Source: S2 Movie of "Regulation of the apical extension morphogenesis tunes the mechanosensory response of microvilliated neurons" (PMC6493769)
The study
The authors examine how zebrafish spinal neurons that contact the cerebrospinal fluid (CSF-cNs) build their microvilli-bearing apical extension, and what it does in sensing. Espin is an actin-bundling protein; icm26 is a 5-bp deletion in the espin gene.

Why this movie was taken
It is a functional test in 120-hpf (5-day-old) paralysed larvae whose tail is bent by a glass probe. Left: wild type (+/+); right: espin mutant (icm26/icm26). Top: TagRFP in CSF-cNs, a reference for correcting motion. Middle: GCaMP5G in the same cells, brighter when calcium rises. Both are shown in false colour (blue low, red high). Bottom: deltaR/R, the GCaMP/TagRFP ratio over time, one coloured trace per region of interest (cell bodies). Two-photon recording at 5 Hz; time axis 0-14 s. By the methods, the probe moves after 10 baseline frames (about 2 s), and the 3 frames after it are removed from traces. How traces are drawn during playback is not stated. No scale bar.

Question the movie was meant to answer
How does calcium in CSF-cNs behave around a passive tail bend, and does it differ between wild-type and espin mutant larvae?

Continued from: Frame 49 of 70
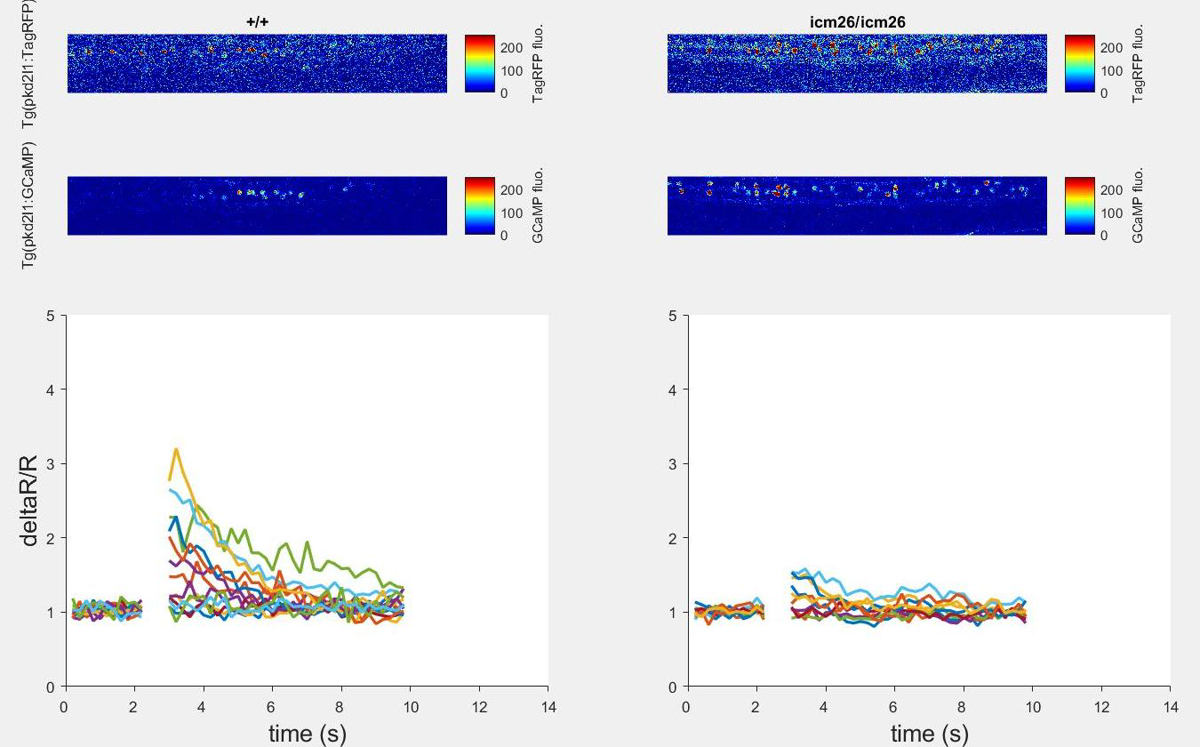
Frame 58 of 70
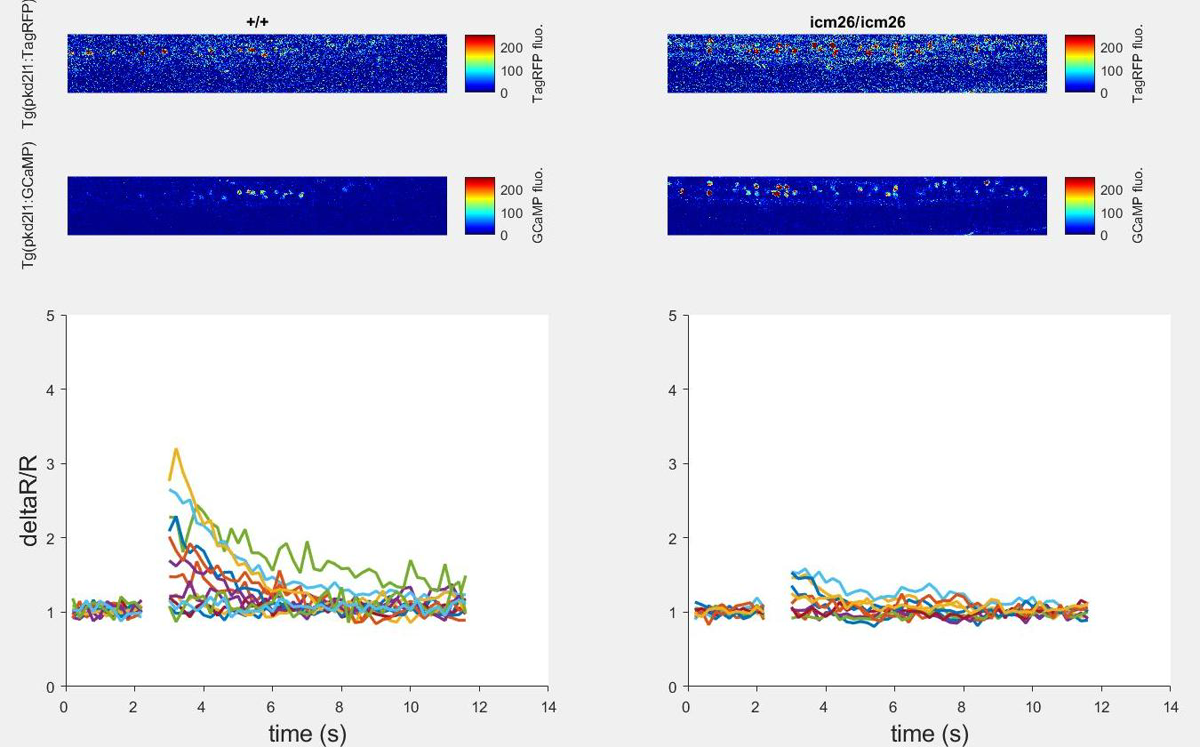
CSF-contacting neurons in both genotypes are now essentially back at rest, except for one fluctuating wild-type cell. Most wild-type cells lie between about 0.9 and 1.2, with brief excursions to about 1.3 to 1.4, and the GCaMP of the central cluster is on average close to its level before the bend, as expected if little calcium remains above rest. Mutant cells stay within about 0.9 to 1.2, no wider than their scatter before the bend.

The slow wild-type cell does not continue the smooth decline described last time. It jumps to about 1.7 at 10.0 s, falls to about 1.3 and rises to about 1.65 at 11.0 s. A further peak near 1.5 at 11.6 s cannot be assigned to it with certainty, because another trace jumps up and crosses it just before. Most other traces do not share these jumps, so they are unlikely to be a renewed response to bending. Each is largely lost within a few samples, which favours noise in a dim TagRFP reference, although spontaneous channel opening or spiking in this one cell remains possible.

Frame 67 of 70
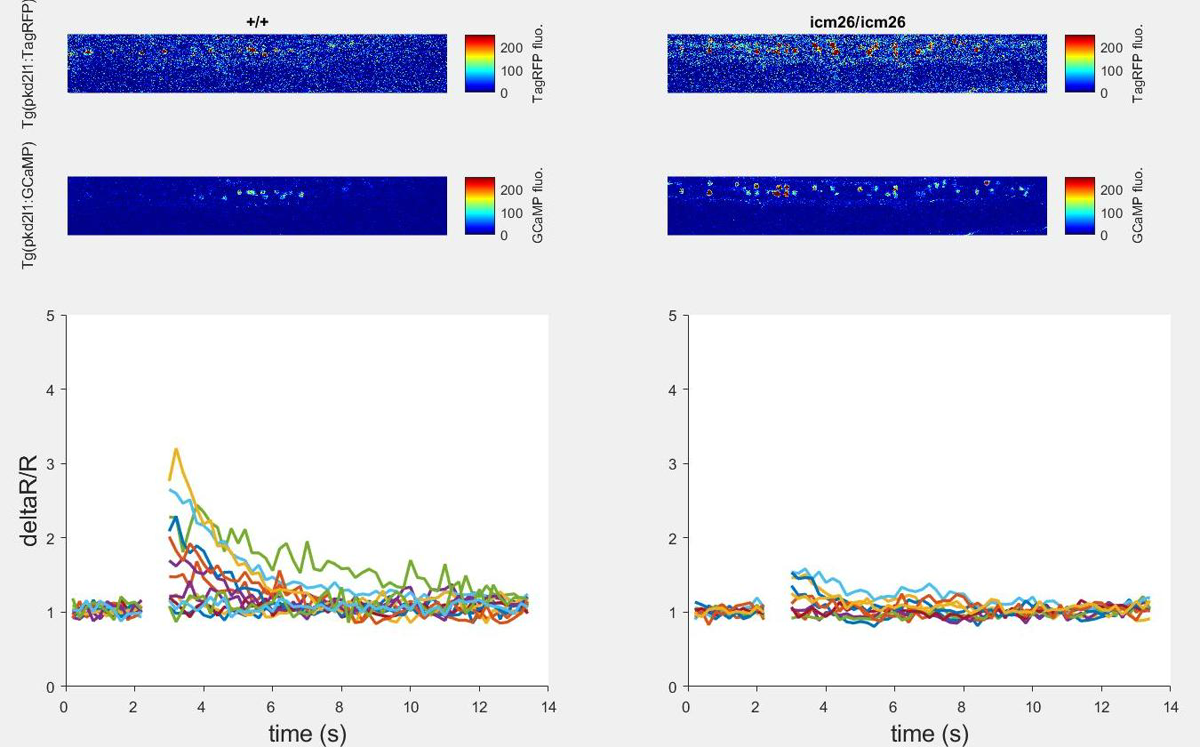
CSF-contacting neurons are back near baseline in both genotypes, about 11 s after the bend. The trace of the slow wild-type cell has merged with the others at about 1.2 by 13.4 s, with no further large swings, and the other wild-type cells stay at about 0.85 to 1.3. Because its elevation fades, this cell probably did carry lingering calcium with noise on top, rather than a permanent focus offset. Mutant cells remain at about 0.9 to 1.2, with no delayed rise.

The wild-type GCaMP cluster is still visible although its ratios are near 1, so brightness there, as in the mutant, includes resting signal.

The genotypes therefore differ here mainly in the size of the transient after the bend: strong in several wild-type cells, small but not absent in the mutant. This fits espin-bundled microvilli helping to couple bending to calcium entry, probably through Pkd2l1, but one larva each cannot exclude unequal bending or a different sample of cells in the focal plane.

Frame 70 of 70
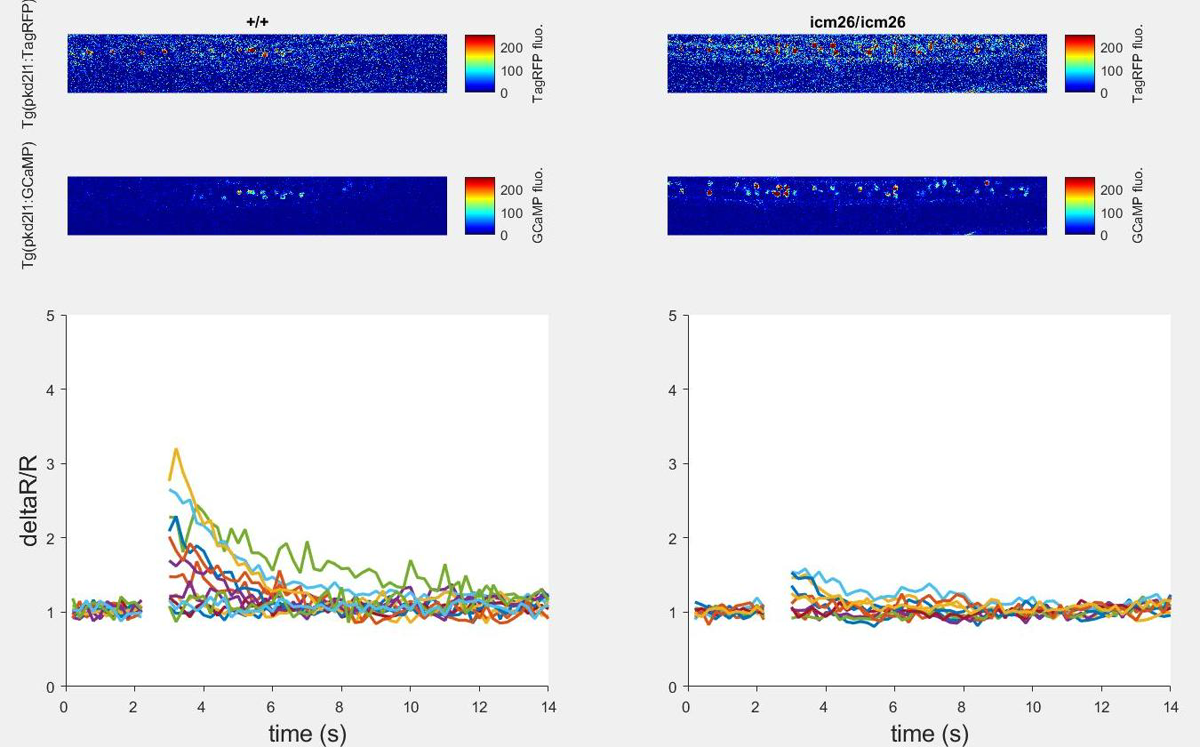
CSF-contacting neurons of both genotypes stay at or near rest to the end of the recording at 14 s, with no new calcium response. Wild-type ratios lie between about 0.9 and 1.3 and mutant ratios between about 0.9 and 1.25, and the changes since the last note are no larger than sample-to-sample noise. A few traces end near 1.2 in both larvae, within the scatter seen before the bend, so this is more likely noise or slow ratio drift than residual calcium, although a trace of the latter cannot be excluded in the slow wild-type cell.

The somata keep their positions and largely their GCaMP brightness, so the cells outlast the bend without visible displacement or loss of signal. The mutant's small early rises mean that calcium entry is weak but not abolished in this larva; in other work, loss of Pkd2l1 itself abolishes the response of dorsal cells on the stimulated side to passive bending (PMC4786674). Some Pkd2l1-dependent entry probably persists through disorganised or shortened microvilli, but neither the microvilli nor the channels are visible here.

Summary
CSF-contacting neurons line the central canal and reach into the cerebrospinal fluid with a microvilli-bearing extension. From other work, spinal curvature opens Pkd2l1-dependent channels there, depolarising the cell and raising calcium. In these paralysed larvae only the probe should deform the cord. Cells of both genotypes rest until 2.2 s, with ratios of about 0.8 to 1.2. At 2.4 s the cord is pushed sideways, and one sample later it is back in place, so the stimulus was probably a brief push. By 2.6 s GCaMP in several central wild-type somata has risen about 1.5 to 2.6 times, and flanking puncta, probably axons, brighten too; the mutant's somata show no such average rise. The traces resume at 3.0 s, with about seven wild-type cells at 1.5 or more, the strongest peaking near 3.2 at 3.2 s. Mutant cells reach at most about 1.6. The strongest wild-type cell loses half its rise within about a second of its peak, and most cells approach baseline by 8 s, while one lingers beyond 10 s. By 14 s both larvae are near rest. Poorly bundled microvilli probably weaken the coupling between bending and calcium entry, but neither microvilli nor channels are visible here.

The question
After the bend, calcium rises within about 0.4 s in several wild-type neurons and decays over seconds, whereas in the espin mutant the rises are fewer and much smaller, yet not absent. Frame 12 shows the displacement, frame 13 the first wild-type GCaMP rise, frame 22 the first post-bend traces, and frames 31 to 70 the recovery without a clear delayed mutant response. The movie answers clearly how calcium behaves after the bend in these two larvae, but only partly whether genotype causes the difference. There is one larva each, and the bends may not be equal: in frame 12 the visible wild-type cells shift by about 1.5 to 4 soma widths and the visible mutant cells by about 1.5, though in opposite halves of the field. The planes may also sample different cells, and response size depends on cell type and side (PMC4786674).

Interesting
1. Wild-type neurons respond unequally: some pass 2 while others stay near 1, and the somata that brighten lie together in the central stretch of the row. Local strain near the probe, bend side or cell subtype could explain this. The heterogeneity is clear, its cause is not. Bending the same larva to each side and at several sites, then identifying dorsolateral and ventral cells, would test it.

2. Puncta flanking the wild-type row brighten with the somata, about twofold on one side, and fade within one to two seconds; TagRFP there does not change. If they are CSF-cN axons, the sensory signal reaches the output synapses. I am confident of the rise, less so of the identity. Single-cell labelling, or calcium imaging while blocking sodium channels, would test whether spikes carry it.

3. One wild-type cell, already above 2 at 3.0 s, stays raised beyond 10 s. It may clear calcium slowly or keep channels open; its sharp jumps are probably noise. I am moderately sure of the slow decay, but it is one cell. Repeated bends with faster imaging, or patch recording, would help.

